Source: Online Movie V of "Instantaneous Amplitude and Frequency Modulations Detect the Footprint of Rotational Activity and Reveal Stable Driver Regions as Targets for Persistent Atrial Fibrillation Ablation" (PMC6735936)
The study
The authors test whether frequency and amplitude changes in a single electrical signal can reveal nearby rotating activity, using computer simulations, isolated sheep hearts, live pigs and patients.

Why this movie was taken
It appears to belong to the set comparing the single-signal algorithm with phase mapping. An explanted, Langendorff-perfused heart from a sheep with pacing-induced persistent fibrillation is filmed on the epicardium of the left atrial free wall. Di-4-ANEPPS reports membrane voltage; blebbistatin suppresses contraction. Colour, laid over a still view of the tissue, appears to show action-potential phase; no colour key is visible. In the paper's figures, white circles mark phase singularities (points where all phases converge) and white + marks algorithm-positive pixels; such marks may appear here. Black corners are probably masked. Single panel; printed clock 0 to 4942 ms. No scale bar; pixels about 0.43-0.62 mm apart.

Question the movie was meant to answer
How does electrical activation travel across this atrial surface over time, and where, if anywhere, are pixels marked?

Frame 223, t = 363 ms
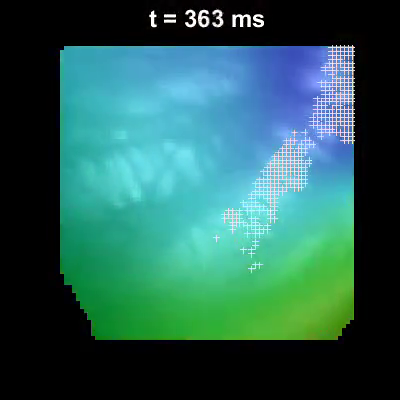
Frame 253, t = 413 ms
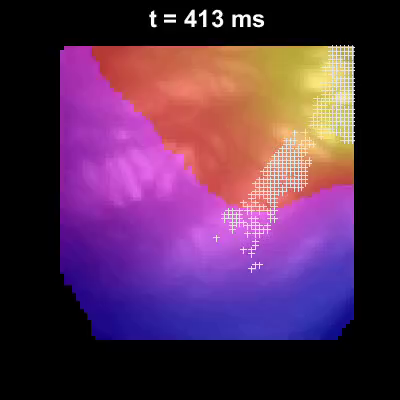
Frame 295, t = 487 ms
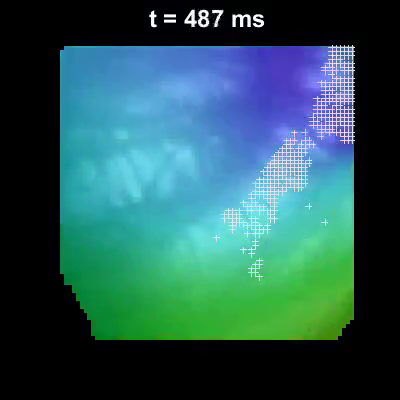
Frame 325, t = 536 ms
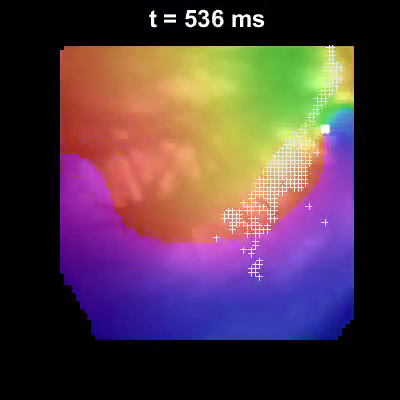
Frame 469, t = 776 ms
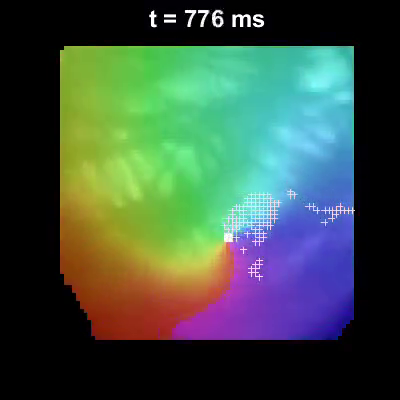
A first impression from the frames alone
Flags outline a track before the rotor appears, and the first rotor then drifts along it. The + band is laid down from about 290 to 363 ms, while waves still cross without turning. The lasting pivot appears only after 503-594 ms, then migrates roughly 12-17 mm along much of the same band by 776 ms. The lead is roughly 200-400 ms, two to three cycles. Slow or incompletely recovering tissue could produce the early signal and also guide the pivot. An unseen rotor beyond the edge could instead have modulated this tissue before drifting in, or the window may look forward.

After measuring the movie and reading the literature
Early rotor flags are drawn backwards in time
In one film of a fibrillating sheep atrium, the computer's marks appear two to three beats before a rotating wave arrives because each mark covers a whole stretch of signal that only later qualifies, as the paper's own supplement plots for this movie.

What cannot be tested comes first: a phase movie holds no raw amplitude, and the authors' code was not rerun. I checked the frequency half of their rule.

The observation is real. Marks appear at 289 ms and by 363 ms fill an oblique band near the bright ridge while waves still cross without pivoting. A phase singularity is first resolved at the right edge at 520 ms, is continuous from 594 ms, and travels about 32 cells, roughly 15-21 mm, by 776 ms. Of 274 early-marked cells, 210 lie within five cells of that path, and 166 lose their mark within 60 ms of its closest approach. The other cells are mostly in the top-right patch, and 78 of 274 switch off before any singularity comes that near.

The early start does not show that the tissue was already abnormal. The published rule needs at least four cycles of rising frequency, with falling amplitude. When the marks came on, 271 of 274 cells had completed only two intervals since the recording began, and three had completed three. None could have met the rule. The second published rule, for stationary rotors, needs high frequency; 264 of 274 fell short. The marks must therefore use later data. Online Figure I shades the interval from its first increasing cycle, and Online Figure IV A plots this for a pixel of this movie, ahead of the singularity at 642 ms. In the middle band the intervals after onset run 124, 117, 106 and 79 ms.

Some measurements do not fit neatly. The upper-right cells show no four-step run in my intervals (0 of 129), and half of far, unmarked cells do; amplitude, unseen here, must supply the selectivity. In the 71 clean middle cells the marks stop before the last interval ends.

Movies VI and VII behave alike. A singularity reached 578 of 1248 and 821 of 1177 newly marked runs, well above time-shifted controls, but the rest were never reached.

A small physiological signal may exist: in the beat ending about 510-530 ms, intervals shorten on one side of the band and lengthen on the other. This fits a source entering across the edge, the Doppler effect the authors invoke, but the change is near the sampling step and the source was not seen. Slow tissue as the cause is not supported: slowness matches the surrounding ring and the path is no slower than shifted copies (p = 0.40). Ridge-guided drift is known from simulation (PMC4637448) and is untested here. The marks in this movie should not be read as real-time prediction.

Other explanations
Slow or poorly recovered tissue makes the early signal and guides the pivot: about 3% as cause of the early flags. For: in the middle band slowness before 500 ms exceeds the field as a whole (0.7-1.0 against 0.4-0.6 ms per cell, AUC 0.68-0.80), and the interval ending at about 409 ms is about 1 ms longer than in the ring (AUC 0.82). Against: slowness is near that of the ring (AUC 0.53-0.60); 1 ms is below the sampling step; the pivot path is no slower than shifted copies (p = 0.40, 364 copies); the slowest strip lies below the band. Amplitude and repolarization were not measurable. Guidance of the path by anatomy is untested: one path, one ridge.

Unseen rotor beyond the edge already modulates the tissue when the flags start: cannot explain marks at 289-320 ms under the published rule, since 0 of 274 cells had enough completed intervals. It remains the likely reason for later shortening, from about 500 ms.

Chance coincidence of flags and path: unlikely. Flag-off with a singularity within 5 cells and 60 ms: 57% against a spatial-shift null median 0, 95th percentile 22%, maximum 66%, p = 0.027. With the window of a check the figure is 43% of 295 runs.

Video artefact: no. All consecutive samples in the first 130 differ and hue advances smoothly except at the first sample and near cores.

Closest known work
PMC6735936 (opened; the source) is nearest: same movie, same rule, positive interval plotted ahead of the rotor. What is left is only the measured lead and the count showing that the rule could not have been met causally at onset. PMC4637448 (opened in passages): simulated spiral waves drift along ridge-like thickness steps; similar to the path along this ridge, but simulation and without flags. PMC6187302 (not opened, abstract only): wall thickness and fibrosis set driver sites in models. Earlier Doppler and amplitude-modulation work is cited by the source (refs 12, 20, 21) and was not opened.

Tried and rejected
Searched for a band-specific abnormality before 500 ms in interval and slowness: no difference from the ring above the sampling step, though the 1 ms interval difference is consistent (AUC 0.82). Positive control: the same measures show the rotor when it comes (middle-band interval 79 ms, slowness AUC 0.90 for wave 4 against the whole field). Pivot path following previously slow tissue: p = 0.40. Shortening run alone predicting flagged cells: fails, 51% of far cells have it and 0 of 129 upper cells. Flags always ending at a pivot: fails later in the movie and in 30-54% of new runs. Causal rerun of the authors' code: not possible.

